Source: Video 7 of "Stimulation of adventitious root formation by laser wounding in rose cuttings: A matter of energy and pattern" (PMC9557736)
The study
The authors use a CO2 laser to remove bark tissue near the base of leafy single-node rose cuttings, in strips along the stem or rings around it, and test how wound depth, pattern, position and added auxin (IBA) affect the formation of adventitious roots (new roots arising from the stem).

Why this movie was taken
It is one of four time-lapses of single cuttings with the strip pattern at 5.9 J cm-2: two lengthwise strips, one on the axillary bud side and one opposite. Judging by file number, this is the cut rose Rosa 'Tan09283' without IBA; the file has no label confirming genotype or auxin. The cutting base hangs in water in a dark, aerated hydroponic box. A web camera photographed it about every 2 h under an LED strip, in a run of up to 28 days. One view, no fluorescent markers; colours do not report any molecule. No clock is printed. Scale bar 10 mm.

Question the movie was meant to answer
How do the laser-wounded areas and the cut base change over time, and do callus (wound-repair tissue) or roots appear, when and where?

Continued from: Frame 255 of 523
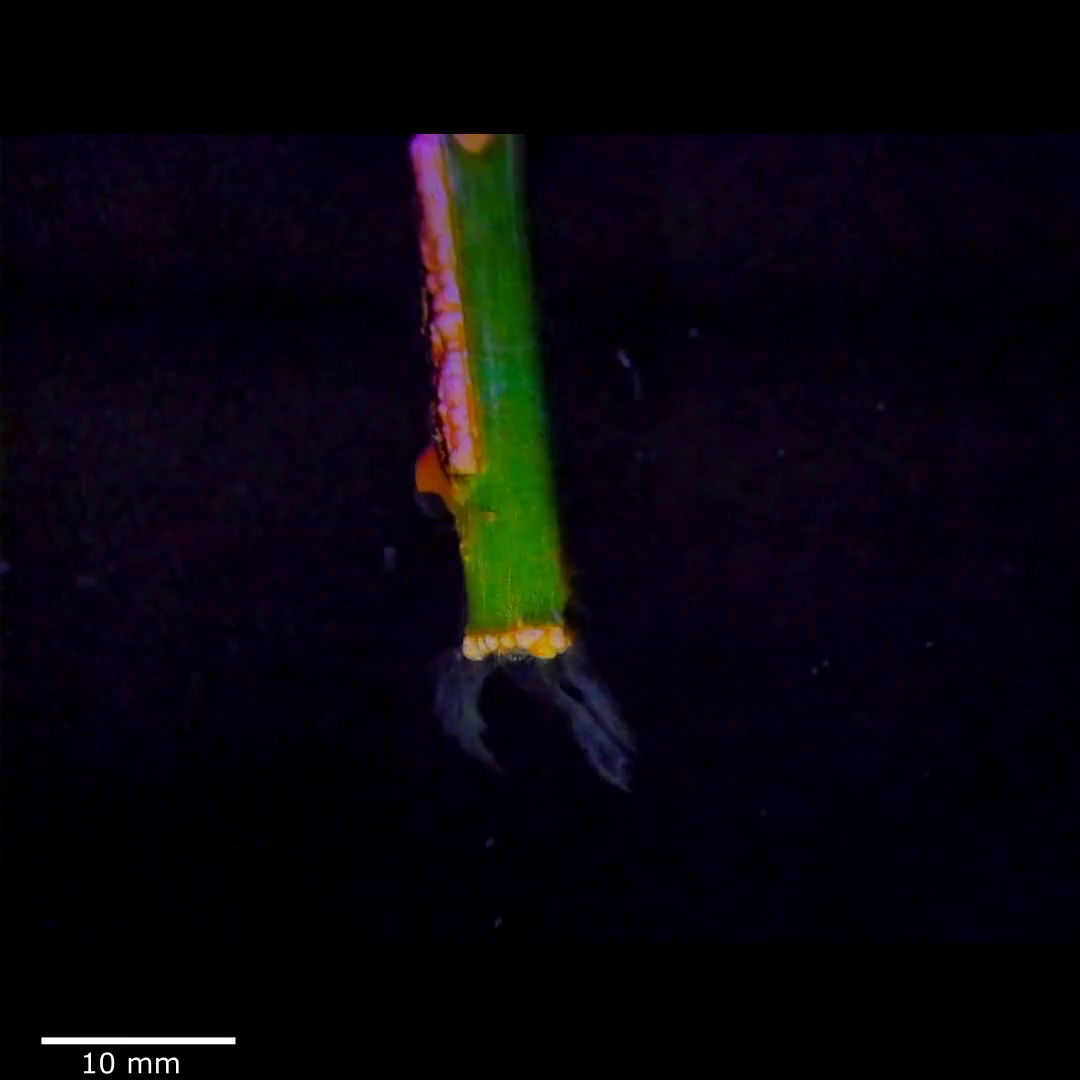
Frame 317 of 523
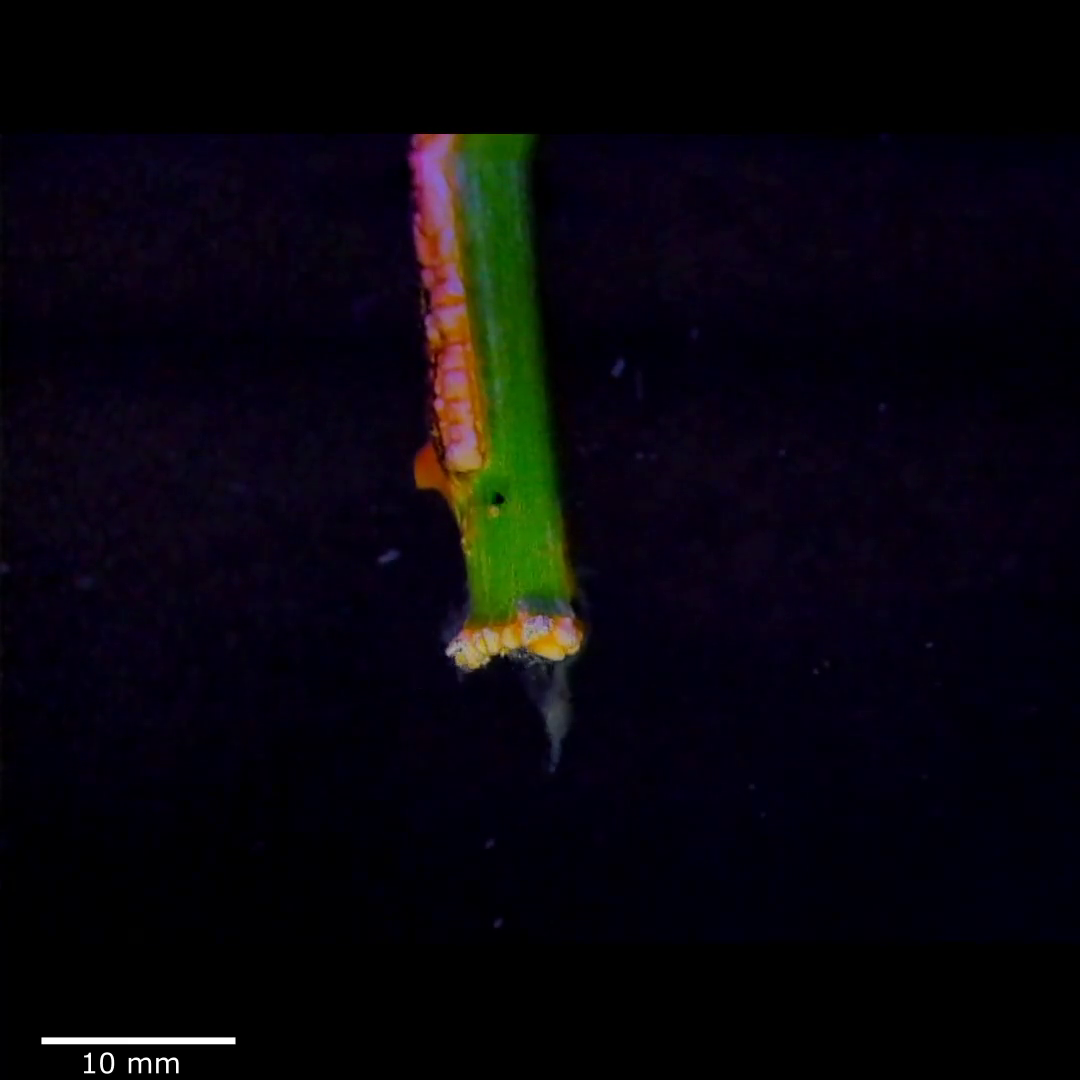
The cutting is now putting on callus fastest at the cut base. The nodules enlarge and push beyond the bark, so the collar widens from about 5.7 to 7 mm and, on the strip side, droops below the cut. Cells near the cambium are probably still dividing and swelling there, perhaps fed by auxin and sugars that collect where downward transport ends.

On the laser strip, growth is more modest: the callus lobes become plumper, more block-like and more sharply divided by grooves, as expected of separate clusters expanding against one another. The projection below the strip keeps its size, which argues against an elongating root; lifted bark or a rose prickle is likelier. No root has emerged.

A dark spot appears on the lower bark and shifts past the fixed lenticel-like bump, so it is a bubble, particle or small organism, not spreading necrosis. The filament tufts shrink or collapse while a pale film clings to the rim and adjacent bark, probably microbial biofilm.

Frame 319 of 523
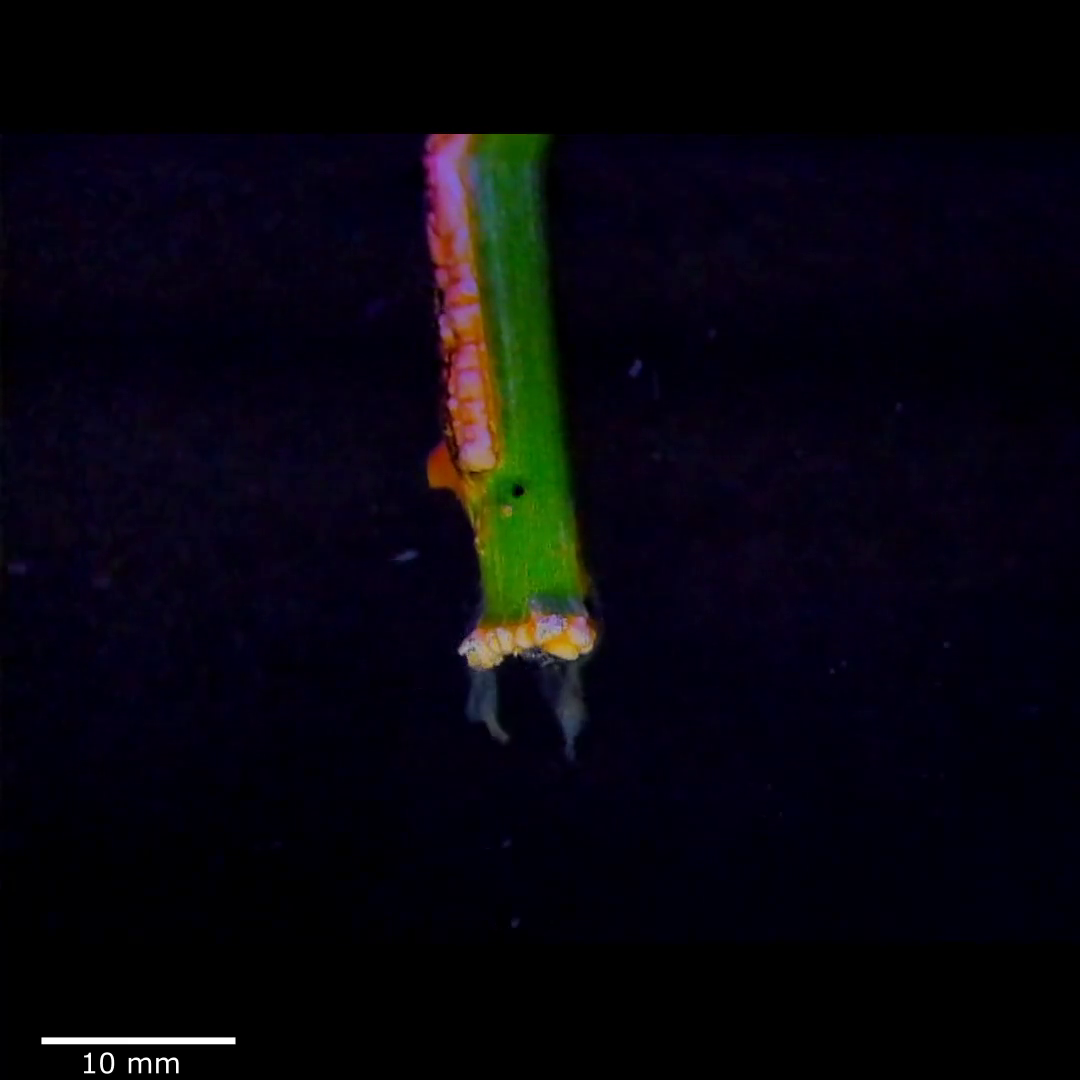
The cutting shows no measurable callus growth or rooting over this step, which holds only one new photograph, roughly 2 h. The nodules at the cut and the lobes on the laser strip keep their outlines, as expected when callus needs many cell divisions to thicken visibly. The stem shifts together with the surrounding specks, so it is not bending.

A second wispy tuft, nearly 4 mm long, again hangs below the strip-side nodules, where one had trailed sideways before folding out of sight. A root could not extend that far in about 2 h; the tuft is also translucent and crooked. The film beside those nodules thins at the same time, so existing biofilm or mucilage has probably slipped down and unfurled rather than newly grown.

The dark spot moves roughly half a millimetre up the bark, away from the lenticel-like bump. This further supports a loose bubble, particle or small organism, not necrosis.

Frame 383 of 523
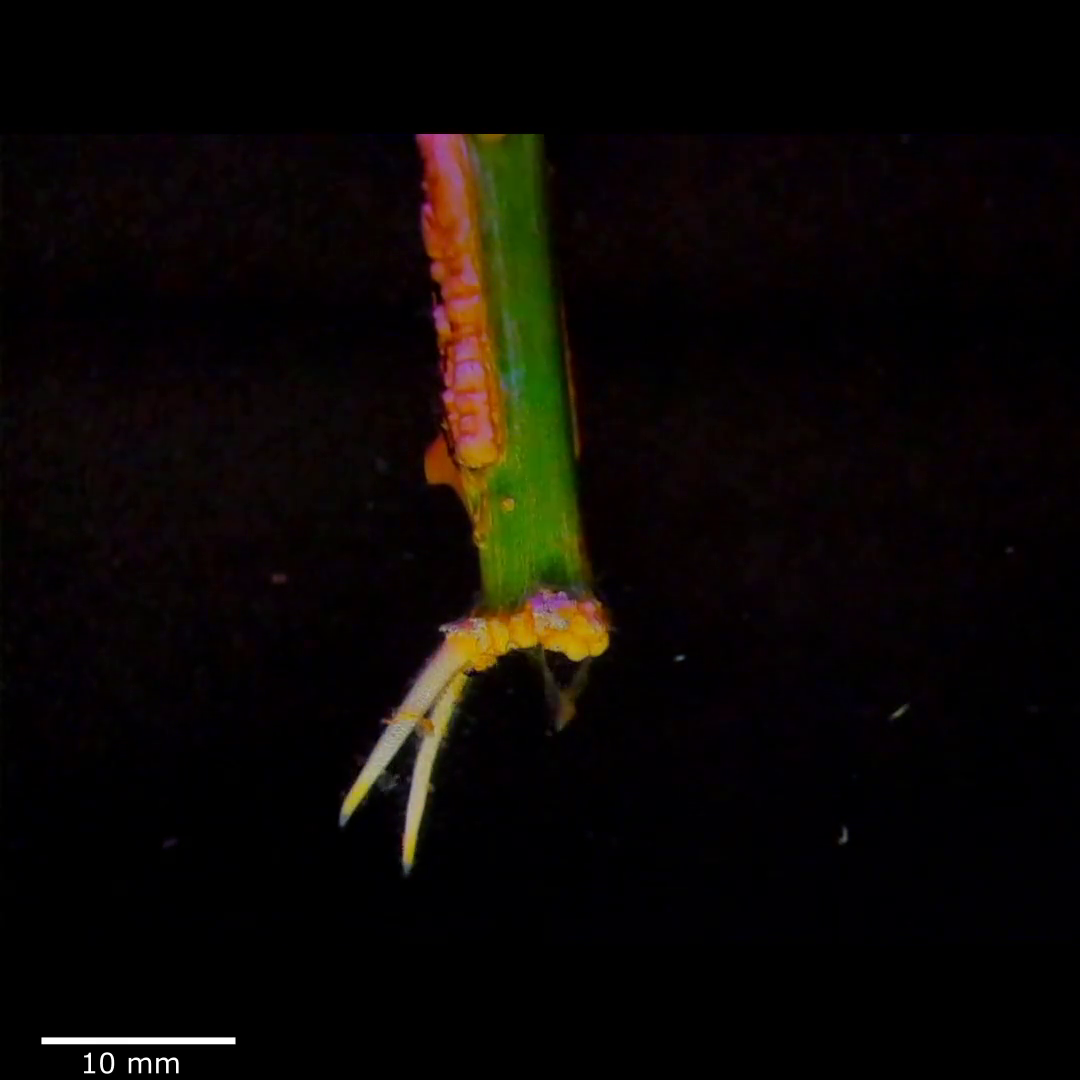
The cutting has moved from callus growth to rooting: two adventitious roots emerge at the strip-side edge of the cut. A pointed tip first breaks through the nodules early in the interval, a second, thicker axis soon becomes distinct beside it, and both lengthen fairly steadily to about 11 mm. Their primordia were probably organising out of sight near the cambium or within callus, where arriving auxin and sugars could support them.

Unlike the wispy filaments, these axes are firm and tapered, with darker tips that are probably root caps. A clinging fragment near the thicker root's tip is left behind as that tip advances, consistent with division and expansion concentrated near the apex. The fine surface fuzz could be root hairs or biofilm.

Base callus becomes somewhat fuller, but strip callus changes little and no root emerges there. Thus wound callus alone does not ensure rooting; the cut end may accumulate more auxin. Loss of the dark spot without a scar further argues against necrosis.

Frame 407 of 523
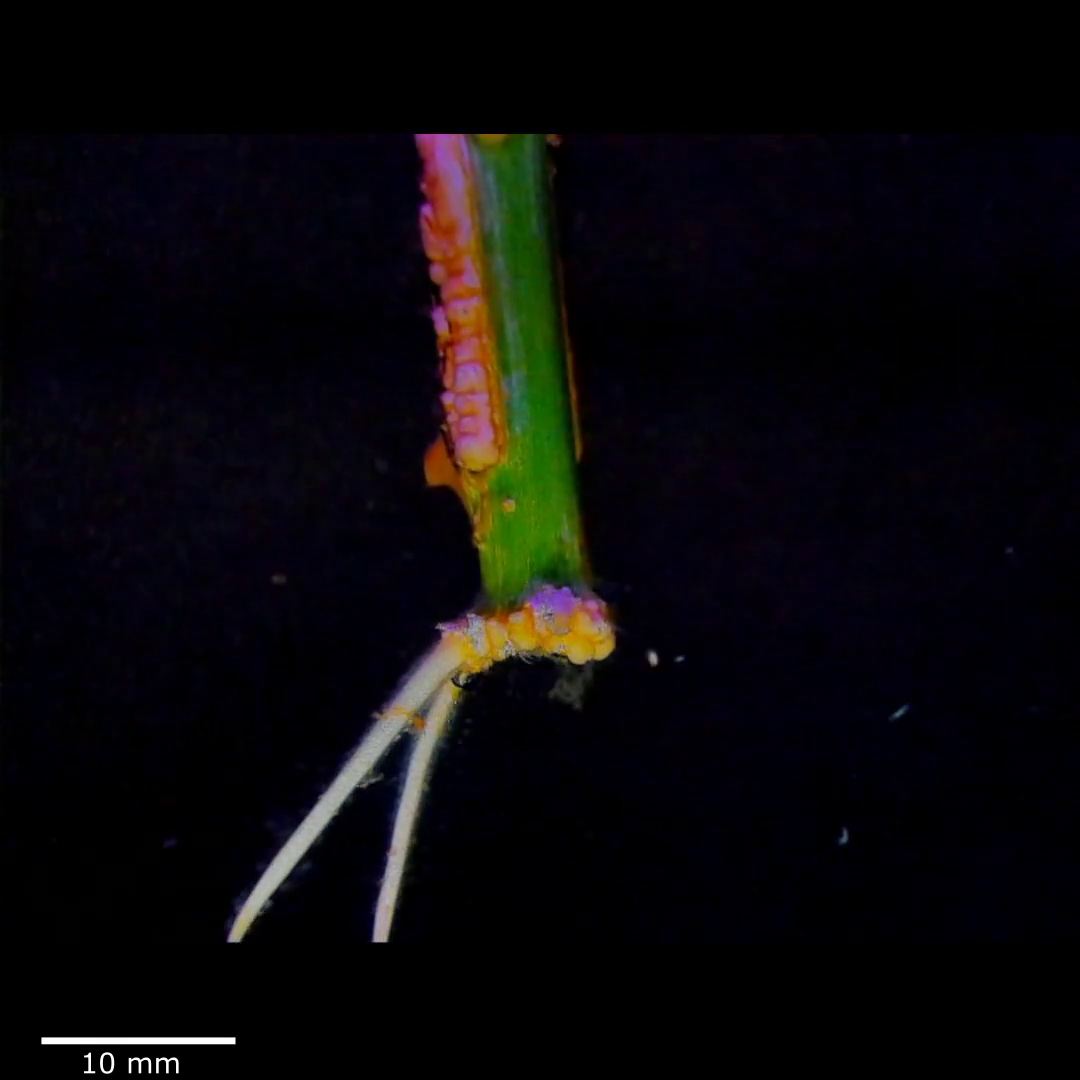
The cutting is now spending its growth mainly on the two established roots rather than on more callus. The thicker root lengthens by about 8 mm in roughly 24 h, until its tip reaches the limit of view, and slows modestly from about 9 to 7 mm a day. The thinner one grows at about 7 mm a day until its tip leaves the field about halfway through, so its final length is unknown.

A band-like fragment across both roots keeps its distance from the callus, as does a wisp lodged farther along the thicker root, while the tips move away. This strengthens the case for tip growth: the apical meristem makes cells that elongate just behind it, then stop and mature.

The thicker root keeps an oblique course, swinging slightly outward, so gravity probably steers it only weakly. The roots' paler shafts coincide with a lighting shift and need not mean maturation.

Base and strip callus hardly change, and no third root or strip root can yet be identified. Existing roots probably compete strongly for leaf sugars. The filaments beneath the cut collapse into a compact tuft.

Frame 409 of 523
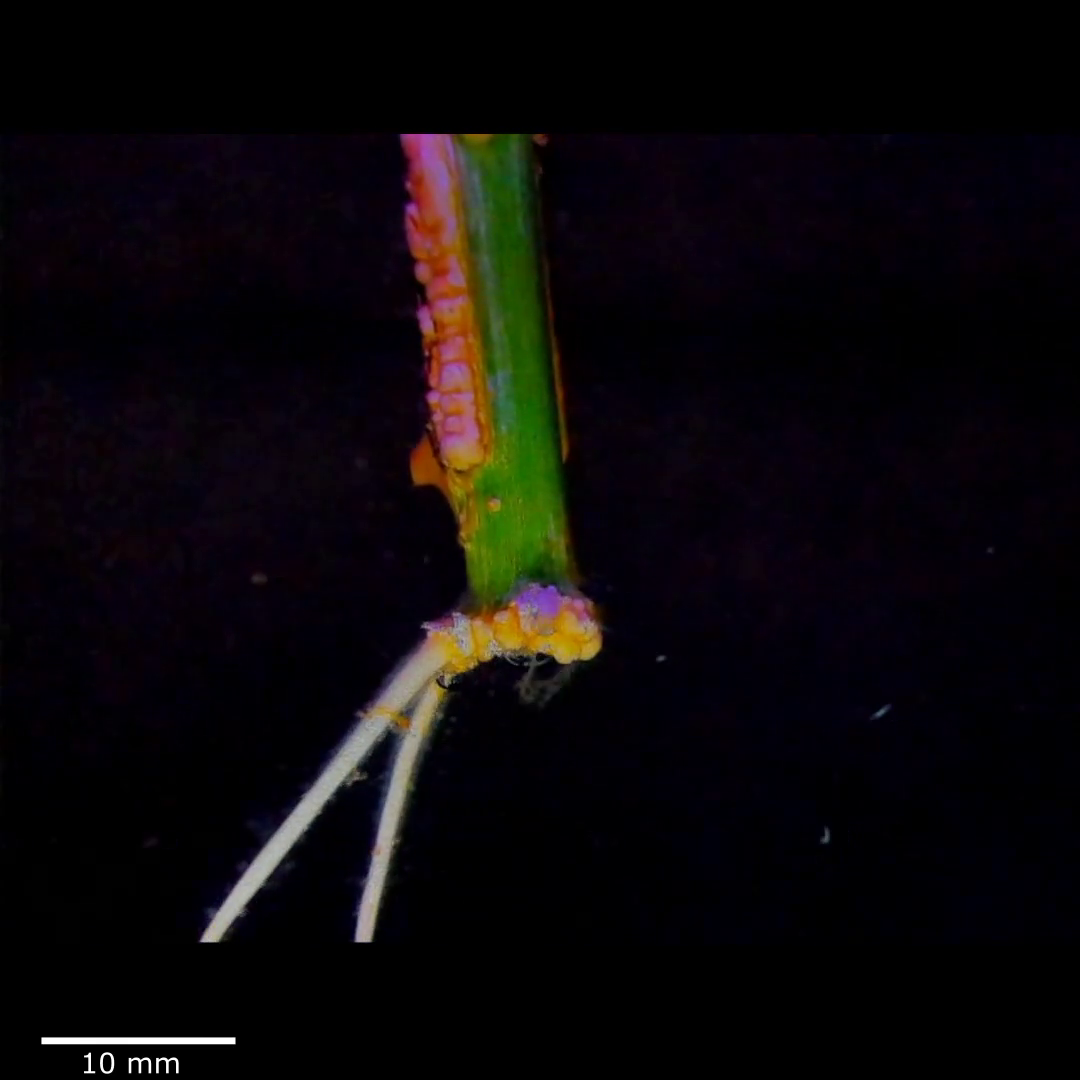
The cutting is still extending its thicker root, while callus growth over this roughly 4 h is too small to see. At the lower limit of view, the root's narrow end is replaced by a wider shaft, so its tip has advanced out of sight and its length can no longer be followed. The earlier pace of about 7 mm a day would predict about 1.2 mm of growth here, probably from cells lengthening just behind the apex.

The whole root also swings slightly outward relative to the stem, by about 0.1 mm near the attached band and about 0.4 mm at the limit of view. A displacement that grows steadily with distance from the base fits pivoting better than straightening of the growth zone. Most of it comes as the whole scene jumps sideways, so a knock or water movement may have shifted the cutting.

The thinner root nearly holds its course, and no third root can be identified. The filament tuft shifts and opens into looser strands within hours, behaving as microbial threads or mucilage in moving water. The brief yellowing at the middle time point affects the whole scene, so it is lighting, not pigment.

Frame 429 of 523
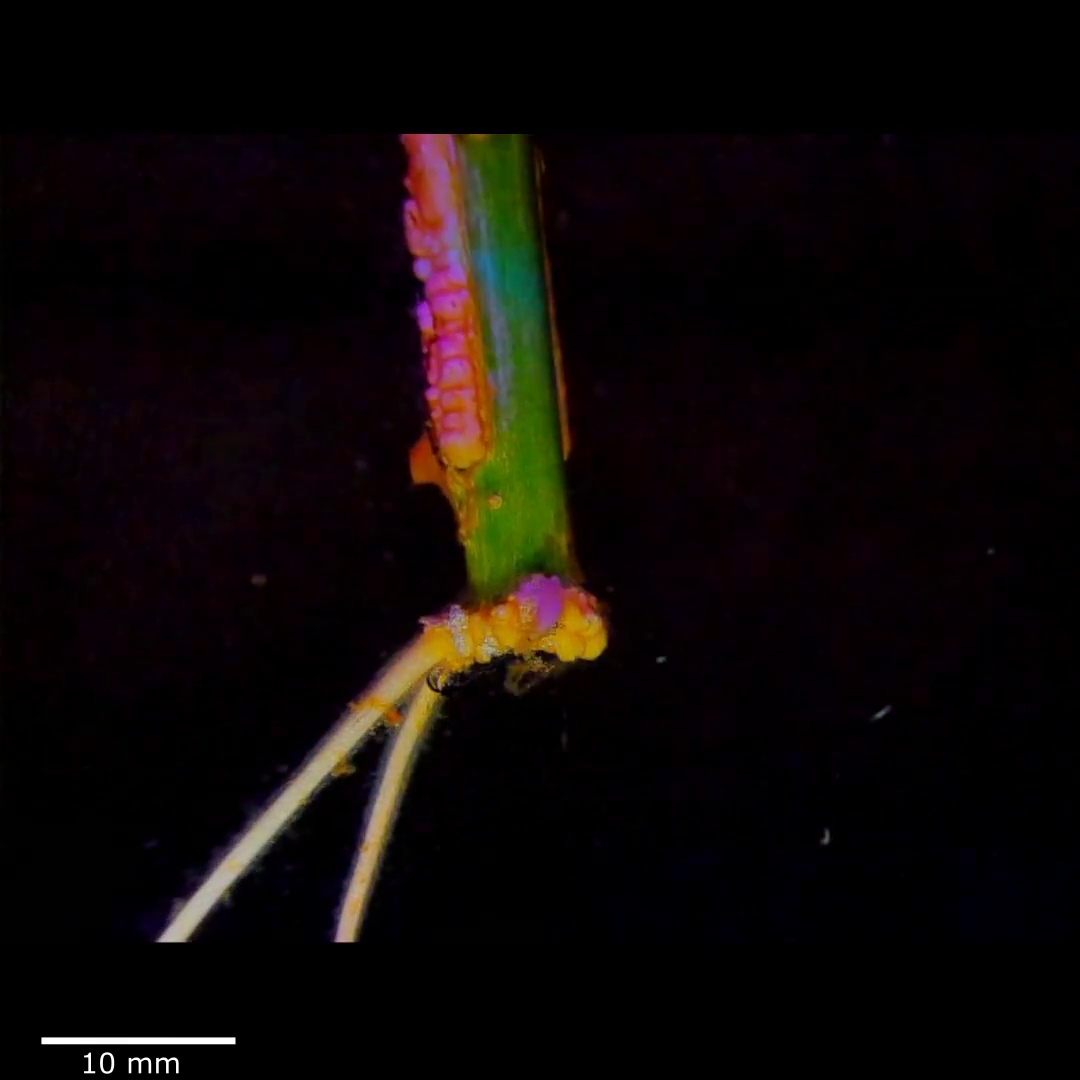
The two roots are being swung outward from their bases while another organ takes shape at the cut end. Over roughly 22 h each root tilts by about 4°, in uneven steps, carrying the thicker shaft about 2 mm outward at the limit of view and the thinner one about 1 mm. The band and wisp also move, less the closer they are to the callus, while the stem stays still, so the shafts are pivoting.

Gravity-guided bending normally occurs in the growth zone near the tip, now out of view. More likely, swelling callus tilts the shared root base, or the hidden tips push against an obstacle as they extend; neither can be confirmed.

A smooth lobe overlapping the bark just above the cut stretches downward by about 0.5 mm and changes from a rounded dome into a tapering finger, unlike the lumpy nodules around it. It is probably a root primordium breaking out, though a callus lobe cannot be excluded. The outer nodules become slightly fuller, so rooting has not stopped callus growth. Strip callus barely changes and bears no root.

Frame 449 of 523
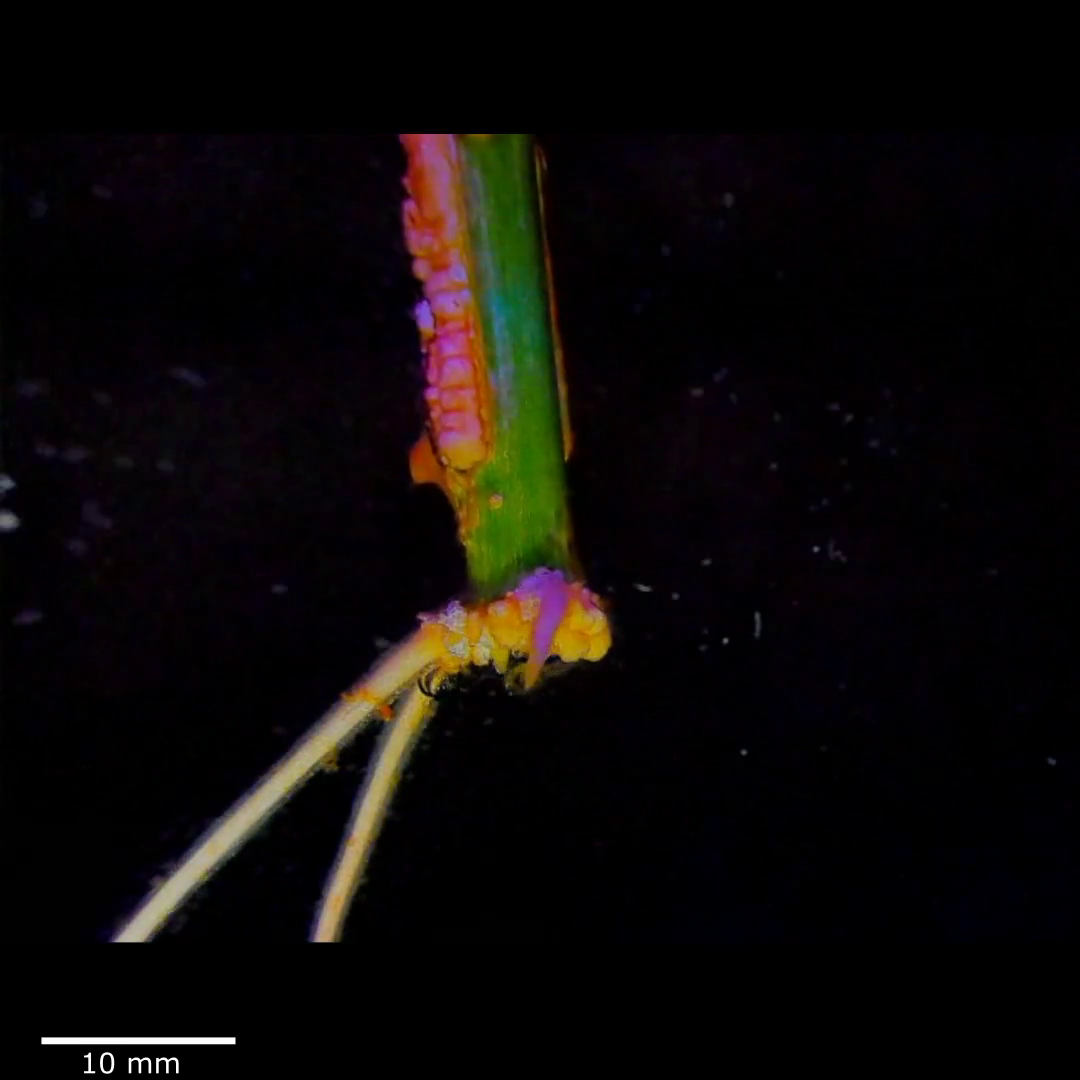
The cutting is making a third adventitious root, so the two established roots have not suppressed new rooting. The smooth lobe overlapping the bark just above the cut stretches steadily into a tapered axis, advancing about 2.5-3 mm over roughly 22 h and passing over the callus nodules to below the rim. Its pointed tip and directional growth now identify it as a root. Its apical meristem is likely supplying cells that elongate behind the tip, and its downward curve suggests gravity guidance. It arises at the cut end but away from the strip flank, which again points to the base, where auxin probably collects, as the favoured site.

The older roots keep pivoting outward at a similar pace, each by another 3-4°, while the stem stays still. A small nodule beneath the rim also protrudes slightly, but is too short and blunt to call a root. Strip callus barely changes and bears no root.

